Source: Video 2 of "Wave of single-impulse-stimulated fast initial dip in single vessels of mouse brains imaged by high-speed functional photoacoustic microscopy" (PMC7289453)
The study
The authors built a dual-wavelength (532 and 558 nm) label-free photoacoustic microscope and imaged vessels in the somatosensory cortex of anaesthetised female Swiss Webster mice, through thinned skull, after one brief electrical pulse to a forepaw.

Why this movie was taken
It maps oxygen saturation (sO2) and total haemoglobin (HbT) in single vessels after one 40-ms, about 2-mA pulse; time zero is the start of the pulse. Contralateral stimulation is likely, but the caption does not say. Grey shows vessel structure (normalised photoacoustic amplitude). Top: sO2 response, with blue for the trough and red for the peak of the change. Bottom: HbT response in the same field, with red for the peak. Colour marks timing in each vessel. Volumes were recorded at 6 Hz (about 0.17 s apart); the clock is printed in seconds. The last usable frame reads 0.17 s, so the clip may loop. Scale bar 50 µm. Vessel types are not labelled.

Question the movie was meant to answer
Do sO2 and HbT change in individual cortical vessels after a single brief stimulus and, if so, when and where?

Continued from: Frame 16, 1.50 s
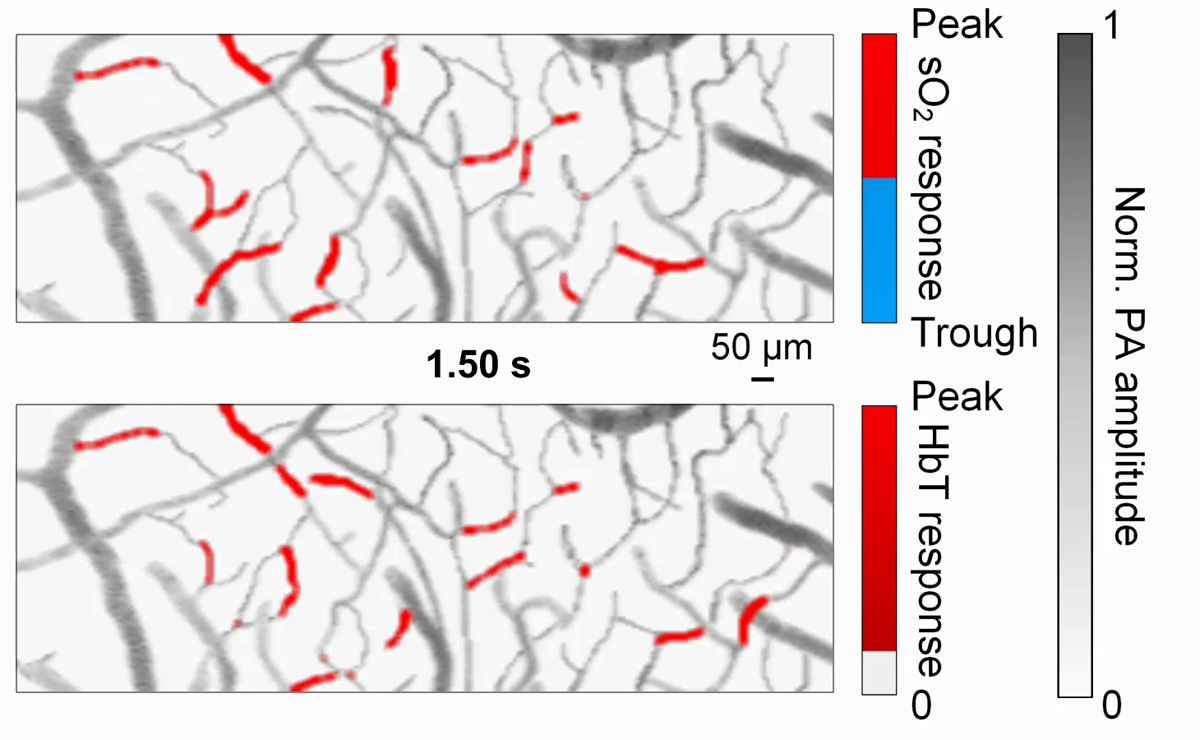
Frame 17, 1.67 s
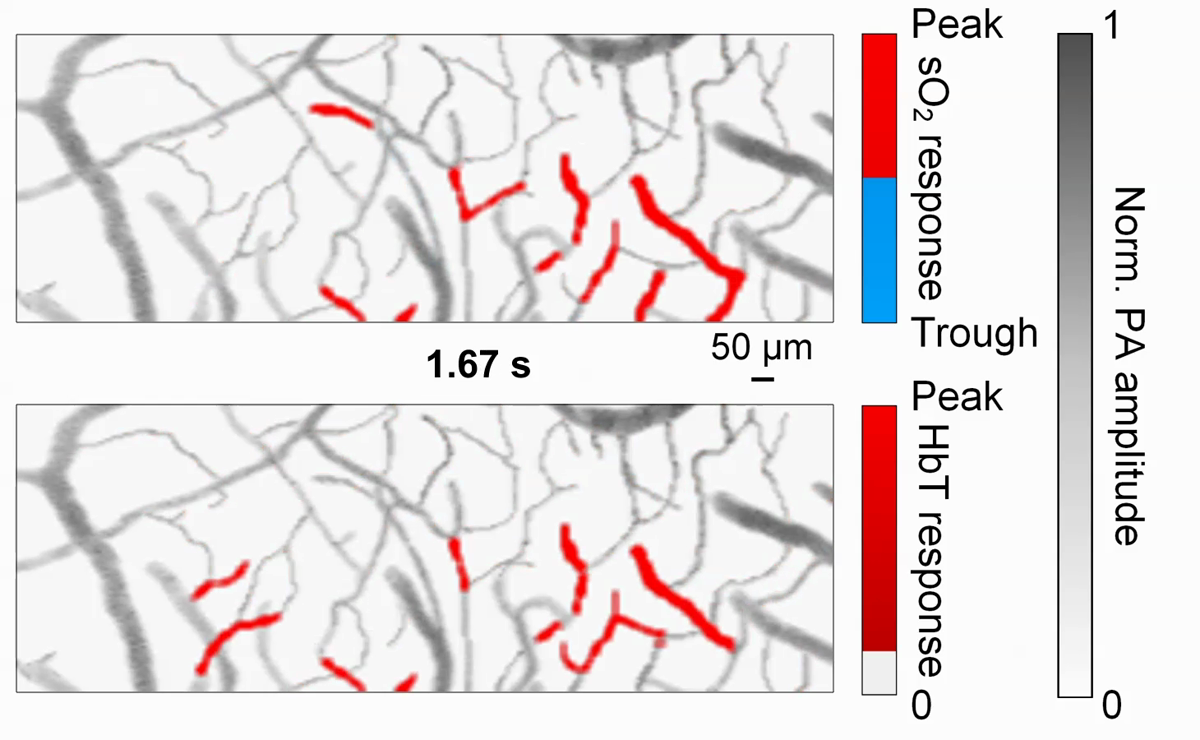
The supply response is now reaching wider vessels, probably small venules collecting better-oxygenated blood. The fine branch that peaked in sO2 at 1.50 s joins a thicker vessel in the lower right, which now peaks in both sO2 and HbT, with the sO2 peak continuing past its next junction. Its marked stretch exceeds 400 µm and extends on both sides of that join, so this branch alone cannot have supplied it all; blood from other inputs, or a local rise in flow, probably contributes.

Farther from the curved trunk, connected central branches also peak in both measures, extending the outward pattern. Volume still leads oxygenation in two central segments, where sO2 now follows HbT by one volume, but trails it in two lower-left vessels and near the new venular peak.

The upper-left branch has lost both marks without the broad left trunk becoming marked, so drainage there remains unproven, though the trunk's larger blood volume could dilute the signal.

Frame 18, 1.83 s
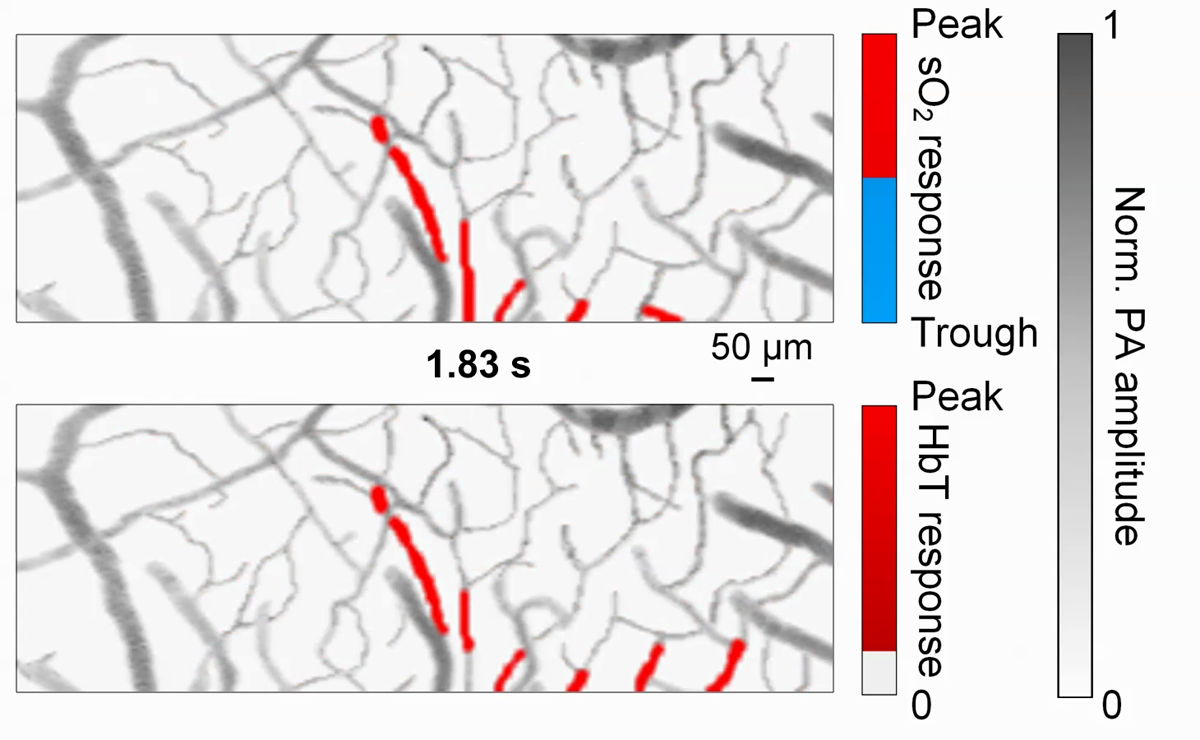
The better-oxygenated blood now seems to be draining through the same collecting routes that earlier carried the dip. Two central branches that peaked in sO2 at 1.67 s meet at a junction, and the vessel below it peaks now; this vessel also troughed after its tributaries, at 0.83 s. Farther left, the vessel running to the large central vein, which troughed at 1.00 s, peaks in both sO2 and HbT, just after a finer branch leading into it. The same order in dip and overshoot, and resting sO2 of about 0.63 and 0.74 in a companion recording, strengthen their identity as venules. The second vessel spans roughly 360 µm, needing about 2.2 mm/s, as in the trough.

HbT remains loosely coupled: below the central junction its peak covers only the upper part of the vessel, and in two lower-right vessels it follows sO2 by one volume, perhaps from slow passive widening or accumulating red cells. Peaks have left most fine branches, so the wave is probably ending. The central vein itself remains unmarked.

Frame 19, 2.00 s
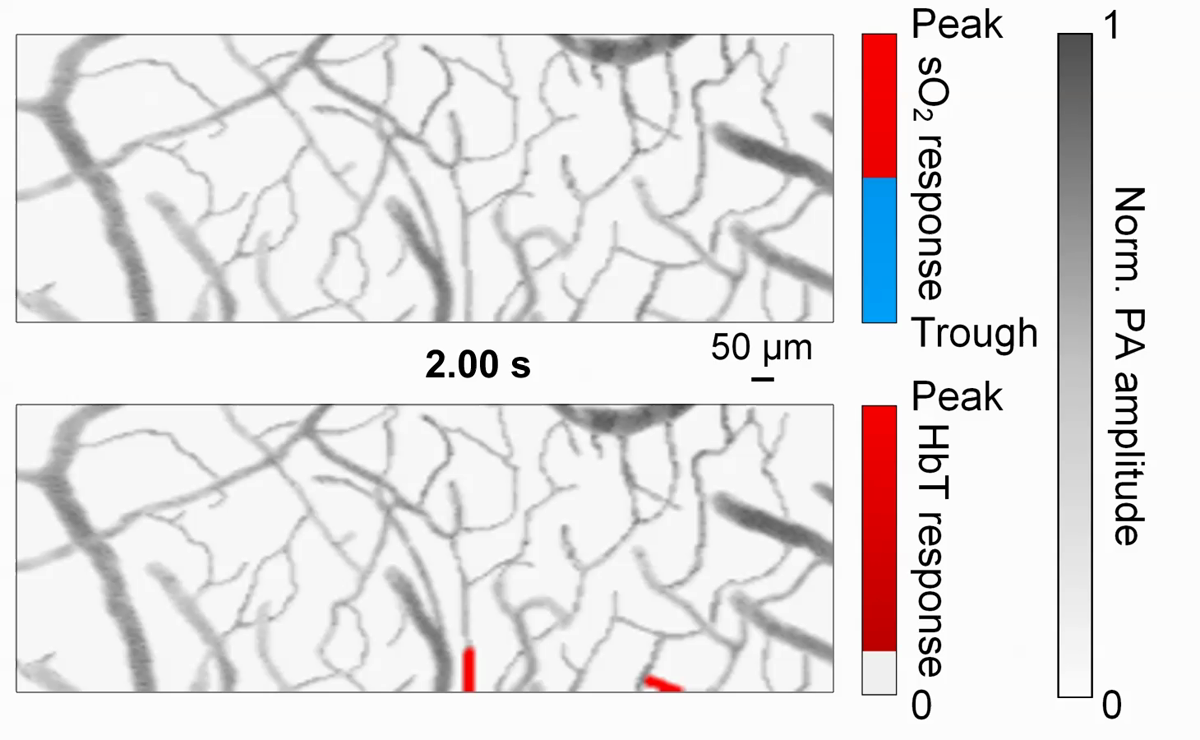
The oxygen overshoot has passed its last marked peak in this field, while blood volume is still reaching its maximum in two probable venular segments. No vessel is now marked for sO2, and HbT peaks only in the lower part of the vessel below the central junction and in a short lower-right side branch. Both reached their sO2 peak at 1.83 s, so volume again trails oxygenation by one volume.

In the central vessel, sO2 peaked along the whole marked length at once, but the HbT peak moved from its upper to its lower part. This supports downstream filling: better-oxygenated blood may arrive first, then red cells accumulate or the compliant wall slowly widens. The lower-right branch likewise follows the vessel it joins, whose HbT peaked at 1.83 s. Around 1.0–1.2 s, volume led or matched oxygenation in most marked vessels, as active arteriolar dilation would predict.

Oxygenation has already settled in most vessels: a companion sO2 recording of this field shows only about a twentieth of the visible vessel length still above its resting level, mostly probable venules. Whether volume has settled is not shown.

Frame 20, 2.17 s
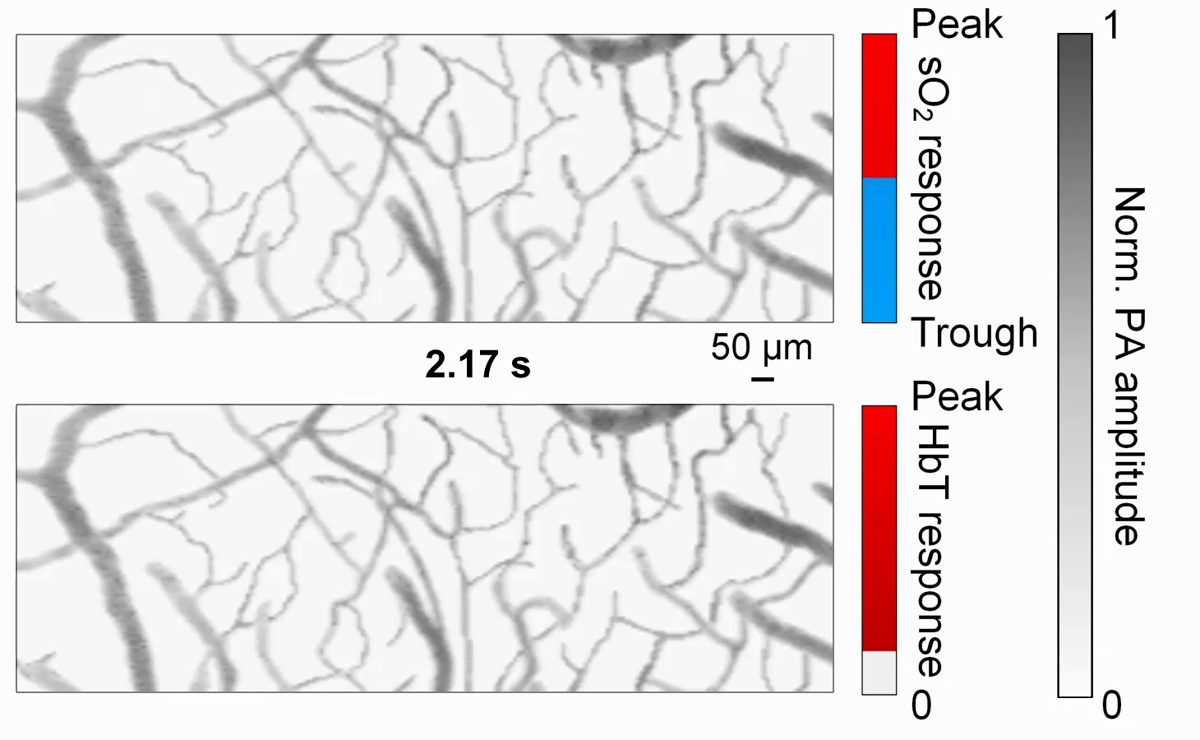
The last two probable venular segments have now passed their blood-volume maximum, so no vessel is marked for sO2 or HbT. This ends the visible sequence of extremes: sO2 troughs from 0.50 to 1.00 s, HbT peaks from 1.00 to 2.00 s, and sO2 peaks from 1.17 to 1.83 s. HbT peaks thus began before the sO2 peaks and ended after them. Resting sO2 in a companion recording of this field, about 0.99 in the first vessels to peak in HbT and 0.64 in the last, supports early arteriolar dilation and later venular filling.

Oxygenation is nearly back at rest. In the companion recording almost no vessel remains above its resting sO2 by now, with the main exception being the lower end of the vessel below the central junction. Blood volume may be slower: the marks show timing rather than size, so HbT could still be raised in many vessels. In other work, smooth muscle regains tone and blood volume declines over a few seconds after a brief stimulus, with veins often slowest; here that recovery would be invisible.

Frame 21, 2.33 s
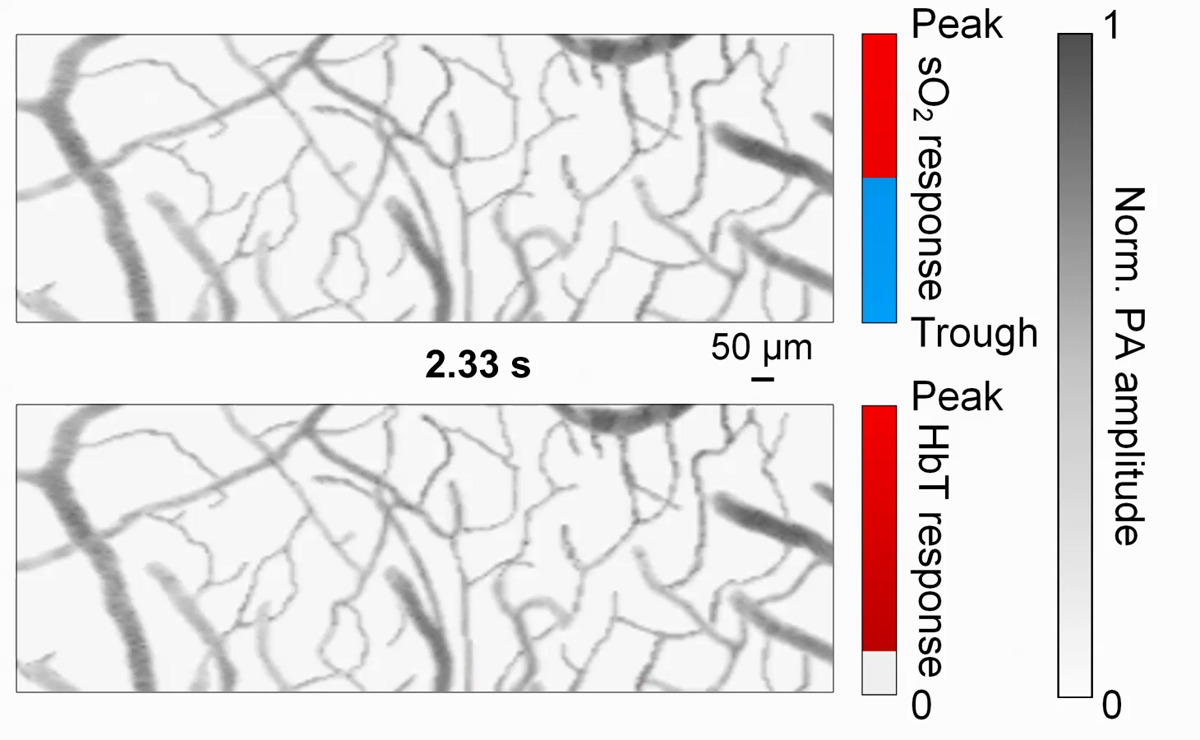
No vessel reached a new sO2 or HbT extreme between 2.17 and 2.33 s, so a second consecutive unmarked volume supports the view that the sequence of troughs and peaks has ended in this field. A companion sO2 recording shows no vessel still displaced from its resting oxygenation by this time, so supply and consumption of oxygen are probably in balance again. Blood volume is probably declining too, as vasodilator signals fade and arteriolar smooth muscle regains tone, but the map cannot show that decline.

The large trunks still carry no mark. The arterial ones are nearly saturated, so little sO2 change is expected there. The central vein is more telling: the probable venule beside it peaked at 1.83 s, and since in other work blood moves through such veins at millimetres per second, a delayed peak might have been expected by now. Its absence does not rule out drainage: blood from unresponsive tissue could dilute the change below the marking threshold, or the analysis may have excluded the trunks.

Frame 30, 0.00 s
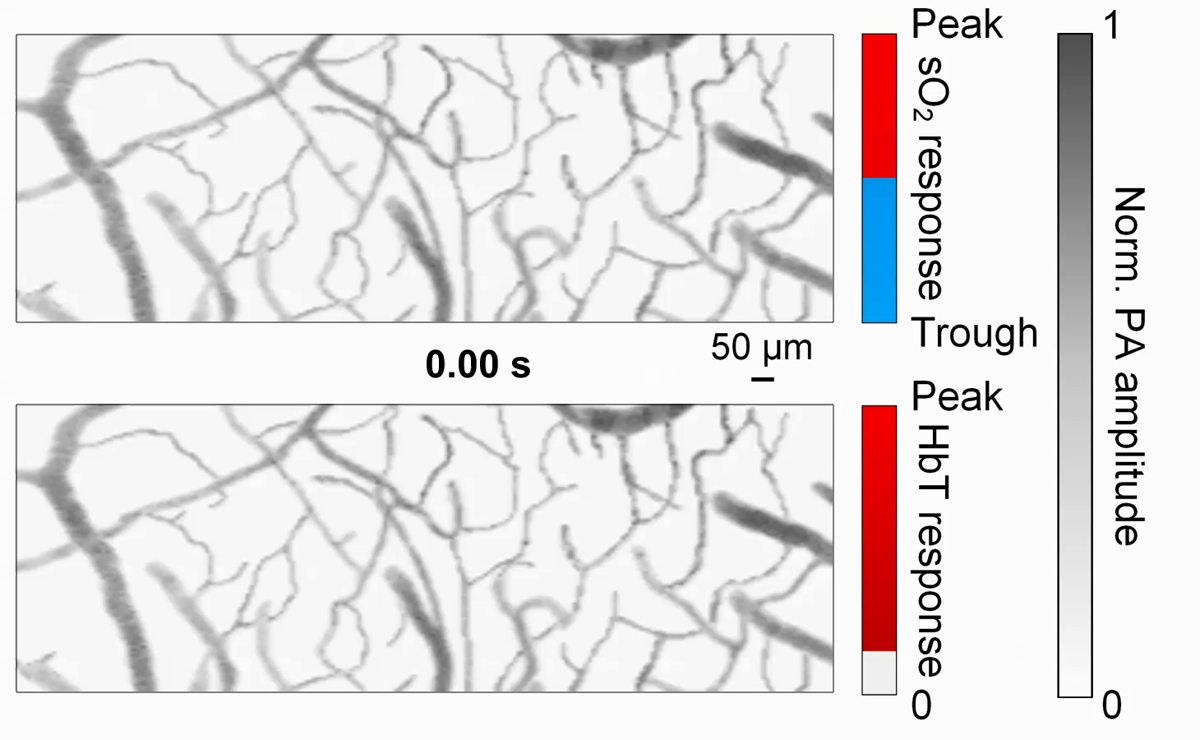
The cortex is shown once more at the start of the forepaw pulse, because the clip has been replayed: it labels this as its second loop, and the clock returns from 2.67 s to 0.00 s. No second pulse has arrived and no recovery has been filmed. No vessel reached a marked sO2 or HbT extreme through 2.67 s, so the observed sequence of troughs and peaks was over by 2.00 s.

Resting vessels and vessels still recovering would look identical here, since both are unmarked and the grey outlines match. That match supports the earlier suspicion that the structure is a fixed reference image, so it cannot show whether arterioles have narrowed back to resting tone. For oxygenation a companion recording fills the gap: sO2 is back at its resting level by about 2.3 s and stays there, with no detected late undershoot, to 3.7 s. Blood volume has no such record, and in other work it can take several seconds to settle after a brief stimulus.

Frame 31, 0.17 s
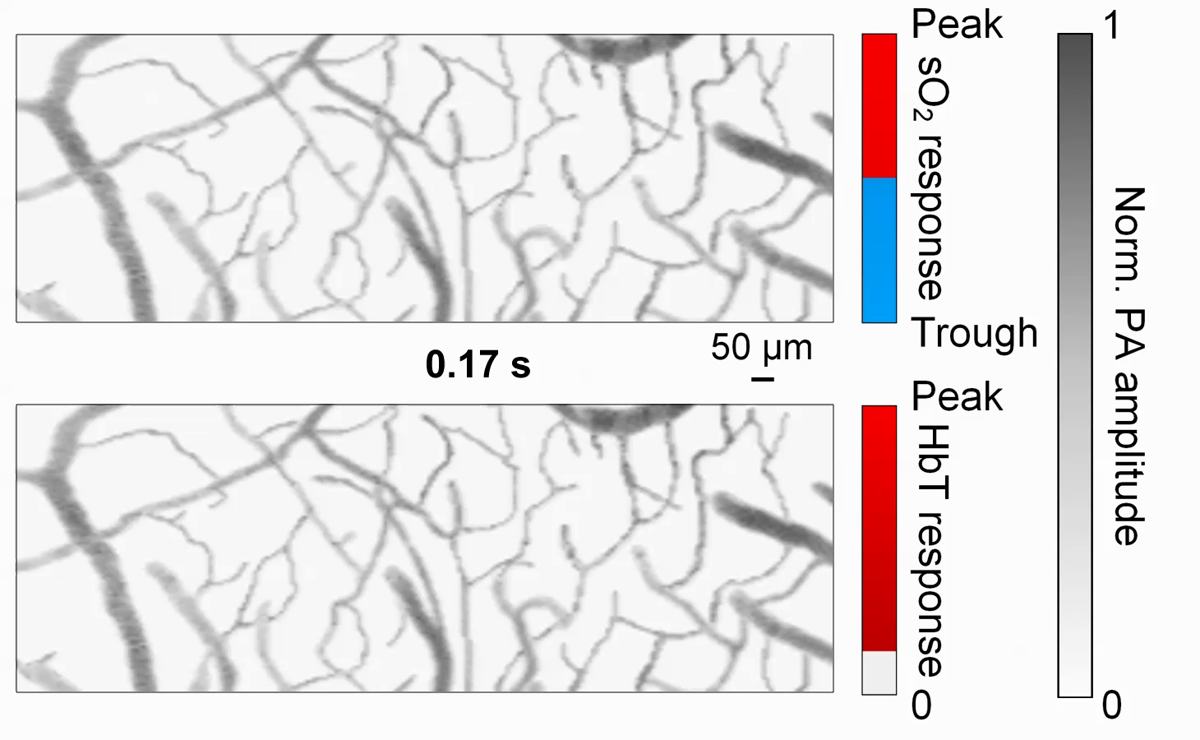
No vessel reaches an sO2 or HbT extreme between 0.00 and 0.17 s on this replay, so the blood's response is still hidden while the cortex has probably already answered the pulse. In rats, contralateral forepaw pulses excite the cortex within about 10 to 16 ms (PMC3400596), and restoring the neurons' ion gradients then raises mitochondrial oxygen use.

Here the silence probably reflects a true delay in the haemoglobin, not just a lack of extremes. A companion sO2 recording of this field shows no detected change anywhere at this moment; one sampled vessel has slipped from about 0.81 to 0.80, which is within its resting fluctuation. Extra oxygen can first come from what is dissolved in the tissue, and haemoglobin must then unload enough to be measured. A fall too small to detect may have started. The HbT map could likewise miss a small early rise or any fall, and flow was not measured.

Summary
The somatosensory cortex answers a brief paw pulse by drawing more oxygen from its blood, then receiving more blood than it needs. From 0.00 to 0.33 s no vessel reached a marked extreme, although neurons had probably already fired. The marks show when each vessel reaches its extreme: a companion sO2 recording of the same field, with matching timing, shows no change at 0.17 s but most fine vessels already below resting sO2 at 0.33 s. From 0.50 to 1.00 s, sO2 troughs appeared first in branches near the arterial trunks, then in finer vessels, then in wider, probably venular ones. No HbT peak was marked until 1.00 s, so oxygen extraction probably outran supply, although slower flow or an undisplayed HbT fall could contribute.

HbT peaks ran from 1.00 to 2.00 s and sO2 peaks from 1.17 to 1.83 s. In other work, vasodilators relax arteriolar smooth muscle on this timescale, so dilation probably sent in more oxygen-rich red cells. Both waves of extremes moved from vessels with high resting sO2 (median about 0.96) to vessels with low resting sO2 (about 0.71), which fits an arteriole-to-venule order. Later volumes had no marks; the companion recording puts sO2 back at rest by about 2.3 s, while HbT recovery was not seen. The clip then looped.

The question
Yes for occurrence, timing and place of the extremes in this recording. Many individual vessels are marked for both responses, mostly fine ones and a few wider ones. Oxygenation dips first (0.50 to 1.00 s; 0.83 s shows many troughs without HbT marks), then both variables peak, as at 1.50 s. The last sO2 peaks come at 1.83 s, and HbT still peaks in two segments at 2.00 s. Unmarked frames before 0.50 s and after 2.00 s bracket the sequence.

This movie alone does not show response size, onset or recovery. The companion recording supplies them for sO2: in one sampled vessel it fell from about 0.81 to 0.75, then overshot by only about 0.01. Its resting sO2 also identifies the curved and right-hand trunks as arterial and the left and central trunks as venous. Neither gives an unstimulated control or variability between trials, HbT decreases are not displayed, and causes remain inferred.

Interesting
First, HbT and sO2 peaked in the same volume along about 70% of the vessel length marked for both. Volume led or matched oxygenation in nearly all such vessels at 1.0–1.2 s; later, volume trailed in a minority, about a fifth of the vessel length with its sO2 peak at 1.83 s. This could reflect active arteriolar dilation followed by passive venular filling. Confidence is low to moderate, because most mismatches are one volume. Faster imaging of labelled smooth muscle and vessel diameter would test it.

Second, some probable venules passed on the dip and the overshoot in the same order, yet trough-to-peak intervals differed: about 0.67 s in the upper-left branch and 1.0 s below the central junction. The dip began within one or two volumes almost everywhere, so the order of minima may reflect when supply reaches each vessel as much as carriage of oxygen-poor blood. Confidence is high for the order, low for the cause. Tracking red-cell velocity and direction alongside sO2 would separate these.

Third, the largest trunks were never marked, although one short arterial stub at the field's edge peaked in HbT at 1.33 s, and central arterioles resting near full saturation peaked in HbT alone. Near-saturated arterial blood has little room for an sO2 rise. The veins may dilute local changes, drain unresponsive tissue, or have been excluded from analysis. Confidence in any one cause for the veins is low; their raw sO2 and HbT traces, averaged over trials, would help decide.

